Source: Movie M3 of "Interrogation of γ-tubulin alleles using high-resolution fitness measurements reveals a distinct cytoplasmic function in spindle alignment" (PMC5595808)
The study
The authors compare budding yeast cells (Saccharomyces cerevisiae) carrying different mutations in γ-tubulin, the protein that nucleates microtubules, using genetic interaction screens and live imaging of the mitotic spindle.

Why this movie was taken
The text cites movies M2-M5 together as wild-type examples for the spindle alignment analysis, so this should be one wild-type cell with a pre-anaphase spindle; which spindle-length class it represents is not stated. The spindle pole bodies (SPBs, the two ends of the spindle) carry Spc42-Cerulean, shown in grey. The green and red circles are probably the tracked positions of the two SPBs; the authors call the brighter SPB the old one, but which colour marks old or new is not stated. The magenta line is probably the bud neck, drawn by hand from the brightfield image. Spinning-disk confocal z-stacks, one every 10 s for ten minutes at 25 °C; printed clock 10 to 610 s. The display is probably a projection. No scale bar.

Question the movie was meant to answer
How do the length, position and orientation of the spindle relative to the bud neck behave over ten minutes in this cell?

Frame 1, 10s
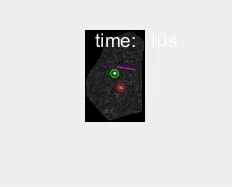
This wild-type budding yeast cell has a short bipolar spindle that it must line up with the bud neck before anaphase, so that each of mother and bud receives one set of chromosomes. Spc42-Cerulean marks the spindle pole bodies (SPBs), which are embedded in the nuclear envelope. At each SPB, γ-tubulin complexes nucleate microtubules on both faces: nuclear ones build the spindle, while cytoplasmic ones reach the cortex. In other work, Kar9 loads mainly on the old SPB's cytoplasmic microtubules and links them to myosin on actin cables, drawing that pole toward the bud, while dynein pulls from the cortex, mostly later. The movie tests how steadily wild-type cells hold this arrangement, as a reference for the γ-tubulin mutants.

Now the SPBs have separated but both lie on the same side of the neck, in the larger compartment, probably the mother. Their spacing is slightly less than the drawn neck width, which fits a pre-anaphase spindle. One SPB sits close to the neck and is clearly brighter, so it is probably the old one, as expected for the bud-directed pole. The spindle is still tilted roughly 30° from the mother-bud axis, with its leading pole beside one edge of the neck. Microtubules are unlabelled, so the forces must be inferred from SPB movement.

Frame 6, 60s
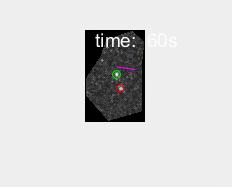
The spindle swings briefly closer to the mother-bud axis, then returns almost to its starting angle without entering the bud. In the first 10 s, the neck-facing SPB shifts sideways toward the middle of the neck by about a sixth of the spindle length while the distal SPB stays almost still. The spindle therefore pivots, and its tilt falls from just over 30° to about 25° by 20-30 s, but is near 30° again at 40-60 s. A brief pull on the leading pole's cytoplasmic microtubules, perhaps through Kar9 and myosin, would move it this way, although a push from the cortex or nuclear rotation could too.

SPB spacing shows no sustained change, so there is no sign of anaphase elongation; a metaphase spindle typically balances outward motor forces against tension from attached chromosomes.

The earlier old-pole assignment is less secure: the distal SPB matches or outshines its partner at 50 s, too fast for Spc42 turnover, so this probably reflects focus or noise.

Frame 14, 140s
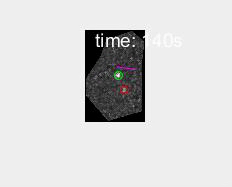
The spindle loses and then regains much of its alignment, pivoting mainly about its distal pole. It nears the mother-bud axis at 70 s (tilt roughly 20°), then turns away to almost 50° by 110 s as the neck-facing SPB slips sideways past the neck edge by over a third of a spindle length and backs slightly away. That SPB returns by 130 s, and the tilt is near 30° at 140 s. The distal SPB moves far less, so forces probably act mainly on the neck-facing pole. Its cytoplasmic microtubules may lose their bud-directed link, or shrink while captured at the cortex beside the neck, then re-engage through Kar9 and myosin. Dynein or microtubule pushing could also contribute.

SPB spacing changes only slightly, so the spindle rotates without clear elongation, although tilt in depth could hide some change. The neck-facing SPB is again brighter at 130-140 s, modestly favouring it as the old pole.

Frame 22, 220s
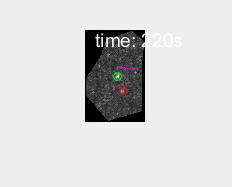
The spindle now stays anchored near the neck, and most of the movement shifts to its distal pole. After a brief turn toward the mother-bud axis at 150 s (tilt near 20°), the tilt returns to roughly 30° and stays close to that through 220 s, with no swing like the one at 110 s. The neck-facing SPB hardly moves, so its cytoplasmic microtubules probably keep a balanced hold on the bud or neck cortex, though nothing draws it into the bud.

The distal SPB instead moves toward its partner by 170-180 s, then back by 210 s, so SPB spacing drops by about 15% and recovers. Metaphase spindles elsewhere fluctuate in length as motor forces and kinetochore tension vary, but the distal pole dipping in depth would look the same in a projection. Either way, net spacing is unchanged, with no anaphase elongation.

The neck-facing SPB is usually brighter but is outshone at 190 s, so its old-pole identity remains provisional.

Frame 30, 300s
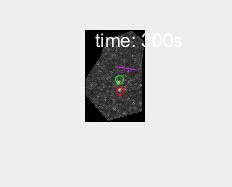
The whole spindle now drifts deeper into the mother, and its apparent length then collapses, so the anchoring seen through 220 s was temporary. Its midpoint moves from about three quarters of a neck width from the neck near 200 s to almost 0.9 by 250 s, mainly because the distal SPB retreats, while tilt eases from about 30° to 20-25° and SPB spacing holds. The bud-directed hold is therefore weakening even though alignment improves.

From 260 to 300 s the neck-facing SPB also backs away, by about a quarter of the original spacing, while its partner edges toward it; by 300 s the Spc42 signals are only slightly more than half their former distance apart. The tracked markers now run about one frame ahead of the signals, which is why they show this minimum at 290 s.

Such a large, fast drop probably reflects the spindle tipping in depth, perhaps as cytoplasmic microtubules release their bud-directed hold or push on the cortex. Chromosome tension overcoming outward motors could also shorten the spindle; the projection cannot separate these. Tilt often reads below 20°, but depth tilt would make that alignment misleading.

Both SPBs stay in the mother without anaphase elongation, and their relative brightness keeps changing, leaving the old pole unresolved.

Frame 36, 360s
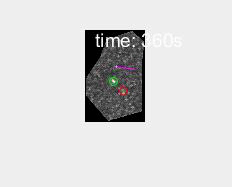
The spindle first recovers its apparent length, then swings out of alignment as far as it did at 110 s. The Spc42 signals place the neck-facing SPB back toward the neck at 310 s, and SPB spacing is about 0.7 of the neck width again by 330 s, as at the start. This quick rebound, with no lengthening beyond the earlier range, favours the idea that the spindle tipped in depth, although a true length fluctuation remains possible.

After 330 s the neck-facing SPB slides past the neck edge and backs away, while the distal SPB shifts less, sideways in the opposite direction. The signals put the tilt near 20° at 330 s, 30° at 340 s and 50° at 350-360 s; the markers show each step one frame sooner. Opposed pole movements mean rotation, probably from cytoplasmic microtubules pulling or pushing at the mother cortex while the bud-directed hold is weak. The spindle midpoint is now nearly a full neck width into the mother, so the swing adds to the earlier retreat.

The neck-facing SPB is usually brighter and clearly so at 360 s, again modestly favouring it as the old pole.

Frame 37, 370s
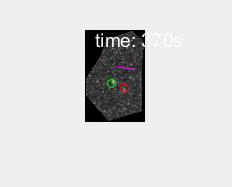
The spindle keeps turning and is now further out of alignment than at any earlier point. The Spc42 signals put its tilt at about 60-65°, up from about 50°. In this step the distal SPB does most of the moving, advancing toward the neck, while the formerly neck-facing SPB stays roughly where it was, still the nearer of the two by about a third of a neck width. The markers, running one frame ahead of the signals, already show that SPB backing away and the tilt near 80°, with the two SPBs at nearly equal distances from the neck.

SPB spacing barely changes, so this is mainly rotation within the mother, with no anaphase elongation. Movement of first one pole and then the other suggests a torque on the whole spindle, probably from cytoplasmic microtubules pulling or pushing at the mother cortex, with too little bud-directed pull through Kar9 and myosin to resist it. Rotation of the whole nucleus could look the same.

The formerly neck-facing SPB remains brighter, so if it is the old pole, that identity is not keeping it near the neck.

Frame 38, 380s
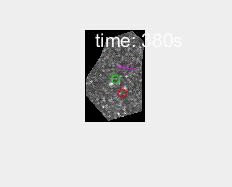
The spindle is at its most misaligned, lying almost parallel to the neck. The Spc42 signals put it at roughly 80-90° from the mother-bud axis, in the positions tracked at 370 s, and the two SPBs are now equally far from the neck within the measurement. The formerly leading SPB has backed away while its partner has come closer, so the turn is still a rotation of the whole spindle.

The markers disagree, showing the leading SPB already back toward the neck at a tilt near 35°. They have run one frame ahead of the signals since about 180-200 s, and their earlier moves reappeared in the signals one frame later, so this is probably the next real step rather than a conflict about the present one.

A spindle held across the mother implies that cytoplasmic microtubules find no effective bud-directed pull through Kar9 and myosin, and that cortical forces in the mother, or rotation of the nucleus, set its angle. SPB spacing stays within its earlier range and both SPBs remain in the mother, so anaphase elongation has not begun.

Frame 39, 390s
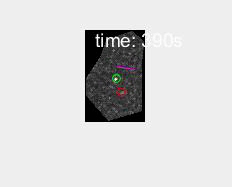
The spindle has snapped back toward the mother-bud axis, so the severe misalignment was reversible. The Spc42 signals turn from roughly 80-90° at 380 s to 30-40° now, about 50° within one 10 s interval. The markers showed this position at 380 s only because they run one frame ahead, so they do not mean that the turn was slower or earlier.

The leading SPB moves back to the neck edge by about 0.4 spindle lengths, while its partner moves deeper into the mother by a similar amount. Opposed movement with similar SPB spacing means rotation rather than lengthening, and the midpoint stays over 0.9 neck widths from the neck, so the spindle realigns without being drawn closer to the bud. Cytoplasmic microtubules at the leading SPB probably regained a bud-directed pull, perhaps through Kar9 and myosin; release of an opposing cortical force or nuclear rotation remains possible.

The neck-facing SPB is much brighter, modestly favouring it as the old pole. Both SPBs remain in the mother, with no anaphase elongation.

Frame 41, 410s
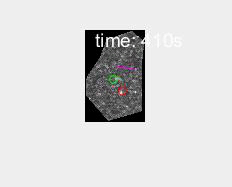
The spindle holds its recovered alignment. The Spc42 signals stay at about 30° or slightly less from the mother-bud axis at 400 and 410 s, and SPB spacing is constant, so the fast turn before 390 s is followed by at least 20 s of rest. At 410 s the neck-facing signal is only a faint smear, but it and the distal signal both lie at the positions tracked at 400 s.

The markers at 410 s instead show a tilt of about 45-50°, with the neck-facing SPB beyond the neck edge. Because they run one frame ahead of the signals, another slip probably follows; it has not happened yet in the signals.

The realigned spindle is still about 0.9 neck widths into the mother, so the bud-directed hold, perhaps through Kar9 and myosin, seems able to orient it but not to draw it back to its starting place. Nuclear rotation remains a possible alternative.

The neck-facing SPB is slightly brighter at 400 s and the distal one at 410 s, probably through focus or noise, so the old pole stays unresolved. There is no anaphase elongation.

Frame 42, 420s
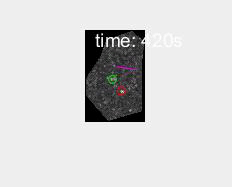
The spindle slips out of alignment again: the Spc42 signals now agree with their markers on a tilt of about 40-45°, up from about 30° at 410 s. The markers showed this turn one frame sooner, so in the signals it takes place within the last 10 s. The recovered alignment therefore lasted roughly 30 s.

The neck-facing SPB lies just outside the neck edge, nearly a spindle length into the mother, so its cytoplasmic microtubules probably lack a steady bud-directed pull through Kar9 and myosin. A competing cortical pull or push, or nuclear rotation, could turn the spindle this way. SPB spacing is unchanged, with no anaphase elongation.

The distal SPB is the brighter one for a second frame, further weakening the provisional assignment of the neck-facing SPB as old.

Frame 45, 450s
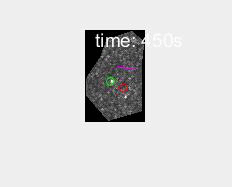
The spindle keeps losing alignment, as a stepwise drift rather than one jump: tilt in the Spc42 signals rises from about 40-45° at 420 s to 55° at 430-440 s. The markers, one frame ahead, continue to about 70° at 450 s. From 420 to 450 s the neck-facing SPB moves outward and backs away by about a quarter of a spindle length, with little change in spacing through 440 s. That implies rotation, probably from cytoplasmic microtubules pulling or pushing at the mother cortex without enough bud-directed pull; nuclear rotation remains possible.

The angle at 450 s is uncertain. The distal SPB gives no distinct Spc42 signal, and a bright spot lies deeper in the mother. If that spot is the SPB, tilt is only about 50° and apparent spacing about 40% greater, a jump too abrupt for typical anaphase elongation. Tipping in depth or noise is more likely.

The neck-facing SPB is brighter again from 430 to 440 s, modestly restoring its old-pole candidacy.

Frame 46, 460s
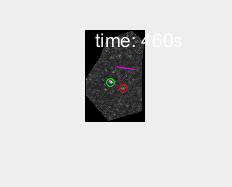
The spindle is now strongly misaligned, and the Spc42 signals confirm it: their tilt is about 70°, up from 55° at 440 s. The distal SPB again gives a signal, faint but in place, and the bright spot seen deeper in the mother at 450 s has gone. That spot was therefore probably noise rather than the SPB, so the rotation stands and the apparent 40% lengthening does not.

The former leading SPB lies about 0.3 neck widths outside the neck edge, while its partner faces the neck from a little deeper in the mother. The markers, one frame ahead, hardly move from 450 s, so the turn is probably slowing. Cytoplasmic microtubules at the leading SPB probably still lack an effective bud-directed pull, so opposing cortical contacts, or nuclear position, may set this angle. SPB spacing is nearly unchanged, with no anaphase elongation.

The leading SPB is much brighter than its partner, which modestly supports it as the old pole.

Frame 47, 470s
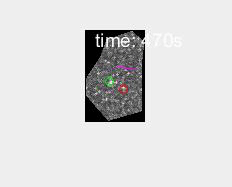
The spindle barely moves and stays strongly misaligned, with the Spc42 signals at about 70-75° from the mother-bud axis for a second consecutive frame. Both signals remain almost where they were at 460 s. The markers shift apart by roughly a tenth of the spindle length, but they run one frame ahead and the signals do not yet show it, so this is not good evidence of lengthening and anaphase elongation has not begun.

This pause suggests that the forces on the two SPBs are roughly balanced: cytoplasmic microtubules may hold opposing cortical contacts, or may simply exert little force, with no effective bud-directed pull through Kar9 and myosin. Unlabelled microtubules leave these possibilities open.

The leading SPB stands out much less from the background than at 460 s, and its partner is now closer to it in brightness. Ten seconds is too short for Spc42 turnover, so this is probably focus or noise, and the old-pole assignment stays provisional.

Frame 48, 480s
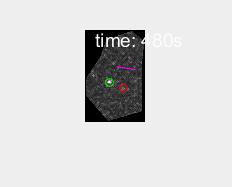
The spindle remains strongly misaligned for a third consecutive frame, at roughly 70-75° from the mother-bud axis. Forces on the two SPBs therefore still seem balanced or weak, with no sign that cytoplasmic microtubules have regained an effective bud-directed pull through Kar9 and myosin. A passively held nucleus would look the same.

The leading SPB's Spc42 signal has shifted outward by just under a tenth of the spindle length, while its partner stays in place. The small separation tracked at 470 s was therefore probably real, reaching the signals one frame later as before. However, spacing stays within its earlier range, so this fits a minor length or depth fluctuation rather than anaphase elongation.

The leading SPB again far outshines its faint partner. That modestly supports it as the old pole, although a partner out of focus would give the same contrast.

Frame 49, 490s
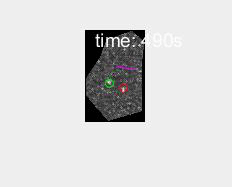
The spindle stays strongly misaligned for a fourth consecutive frame, at about 75° from the mother-bud axis, with both SPBs still in the mother. SPB spacing is unchanged, so neither rotation nor anaphase elongation is detectable. The hold has now lasted at least 30 s, longer than the brief extreme near 370-380 s. Cytoplasmic microtubules are therefore probably in balanced cortical contact or exerting little net torque, still without an effective bud-directed pull through Kar9 and myosin.

The distal SPB's Spc42 signal, faint at 480 s, now nearly matches its partner's, although it sits toward the deeper edge of its marker. The signal returns too quickly for new Spc42 incorporation, so the earlier contrast probably reflected focus or noise. This weakens the support that the 460 and 480 s frames gave for the leading SPB being the old one.

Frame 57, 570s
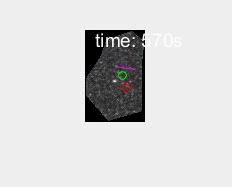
The spindle stays strongly misaligned throughout, at roughly 65-80° in every frame from 500 to 560 s in which both Spc42 signals can be placed. The hold has now lasted about 100 s, far longer than the earlier extreme, so cytoplasmic microtubules probably sit in a stable cortical arrangement in the mother, or pull too weakly to turn the nucleus.

The markers now run two frames ahead of the signals: the distal SPB goes untracked at 500 and 550 s, and its signal is missing at 520 and 570 s. This explains why by 560 s the tracked leading SPB lies just beneath the neck, with tilt near 25-30°, while its bright Spc42 spot remains well to the side through 570 s. The tracked turn is therefore probably real but has not yet reached the signals.

SPB spacing is about 15% shorter around 530-540 s than at 490 s, and briefly shorter at 550 s. Tipping in depth or chromosome tension could explain this, and anaphase elongation has not begun. Both SPBs remain in the mother.

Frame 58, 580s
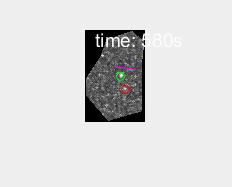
The spindle has turned back toward the mother-bud axis, ending the long misalignment. Both Spc42 signals now give a tilt of about 25-30°. At 570 s the leading signal was still well outside the neck edge, so within 10 s it has moved by roughly 0.6 spindle lengths to face the neck opening. The signals now lie where the markers stood at 560 s, two frames ahead, so the turn tracked then was real.

This is more than rotation. The spindle midpoint also comes back from about 0.85 to 0.7 neck widths from the neck and sideways toward the neck's centre line, so the whole spindle returns about as close to the bud as at the start. A single regained bud-directed pull on the leading SPB's cytoplasmic microtubules, probably through Kar9 and myosin, could both turn the spindle and draw it in; release of an opposing cortical hold or movement of the whole nucleus could also explain this.

SPB spacing is nearly unchanged and both SPBs remain in the mother, so anaphase elongation has not begun. The leading SPB is brighter, modestly favouring it as the old pole.

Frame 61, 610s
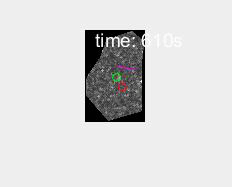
The spindle keeps its recovered alignment and its place near the neck to the end of what can be measured. At 590 and 600 s both Spc42 signals are present, with tilt near 30°, unchanged spacing and a midpoint 0.7-0.75 neck widths from the neck. Between these frames both shift sideways in the same direction, by just under a fifth of a spindle length. Shared movement suggests that the whole nucleus shifts, perhaps pulled or pushed through cytoplasmic microtubules. At 610 s the neck-facing signal is faint and the distal one cannot be placed. The markers there show a tilt near 40° and spacing about 15% shorter, but they run two frames ahead, so the signals cannot confirm it.

Over ten minutes both SPBs stay in the mother without anaphase elongation, while tilt swings from about 20° to 80° or more and back. In this wild-type cell, the bud-directed hold is therefore probably intermittent, with cytoplasmic microtubules repeatedly losing and regaining cortical or actin-based links. No single frame settles which SPB is old, but the neck-facing SPB is the brighter one in about five of every six frames, which favours it.

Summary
This wild-type budding yeast cell keeps a short pre-anaphase spindle in what is probably the mother. Spc42-Cerulean marks the two spindle pole bodies (SPBs); unlabelled cytoplasmic microtubules probably steer the spindle, with Kar9 and myosin known from other work to bring the daughter-bound pole's microtubules to the neck (PMC3983083). Times here follow the Spc42 signals, because the tracked markers run one frame ahead from about 180-200 s and two from about 490 s. At 10 s the spindle is tilted just over 30°, its leading SPB beside the neck. It nears 20° at 70 s, almost 50° at 110 s, then stays near 30° through 220 s. From then it drifts deeper into the mother, and its apparent length dips sharply near 300 s, probably through tipping in depth. It swings from 20° at 330 s to 80° or more at 380 s, snaps back within 10 s, then slips again and lies at about 65-80° from 460 to at least 560 s. By 580 s it is back near 25-30° and close to the neck. The bud-directed hold therefore seems intermittent, and anaphase never begins.

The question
The movie answers this partly. Projected spindle length stays mostly between about 0.6 and 0.8 of the drawn neck width, with a dip to just over 0.4 at 300 s and no sustained elongation. Ten minutes is short for this: other wild-type pre-anaphase spindles lengthen by only about 0.15 nm/s (PMC7895971). The midpoint lies about 0.7 neck widths from the neck at 10 s, about 0.9 by 250-300 s, stays mostly at 0.85-1.0 until 560 s, and is back near 0.7 at 580-600 s. Orientation varies most, from about 20° to 80° or more; it is within about 40° of the axis in two thirds of frames. Missing depth and scale, the marker lead of up to 20 s, and Spc42 signals that fade toward the noise limit precision. One cell cannot define wild-type behaviour: of two companion movies, probably also wild type, one spindle is tilted over 45° most of the time, and the other is mostly well aligned until about 330 s, then often strongly tilted.

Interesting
1. The same SPB stays nearer the neck through every swing, although at 380 s the two are level within the measurement. It is also the brighter one in 48 of 57 measurable frames, which fits an old pole facing the bud. Confidence is moderate, because single frames often disagree and a swap at 380 s cannot be excluded. Imaging Kar9 with an SPB-age reporter would test it.

2. Retreat and misalignment are partly separate. The spindle moves deeper between about 210 and 300 s while still aligned, and is as deep at 400 s (tilt near 30°) as at 480 s (above 70°). Yet the swings beyond 60° occur only while it is deep, and at 580 s it realigns and returns to the neck together. Loss of a neck-side hold may free the spindle for larger swings. The pattern is fairly clear but its cause is speculative. Labelled microtubules in wild-type, *kar9Δ* and *dyn1Δ* cells could test it.

3. Fast turns alternate with holds: about 50° within 10 s at 390 s, against roughly 100 s at 65-80°. The tilt is always to the same side, so cortical contacts may switch between few, lasting states, but light damage or nuclear constraint could contribute. Confidence is low. Faster imaging of microtubule contacts and the nuclear envelope, at lower light dose across many cells, would test this.

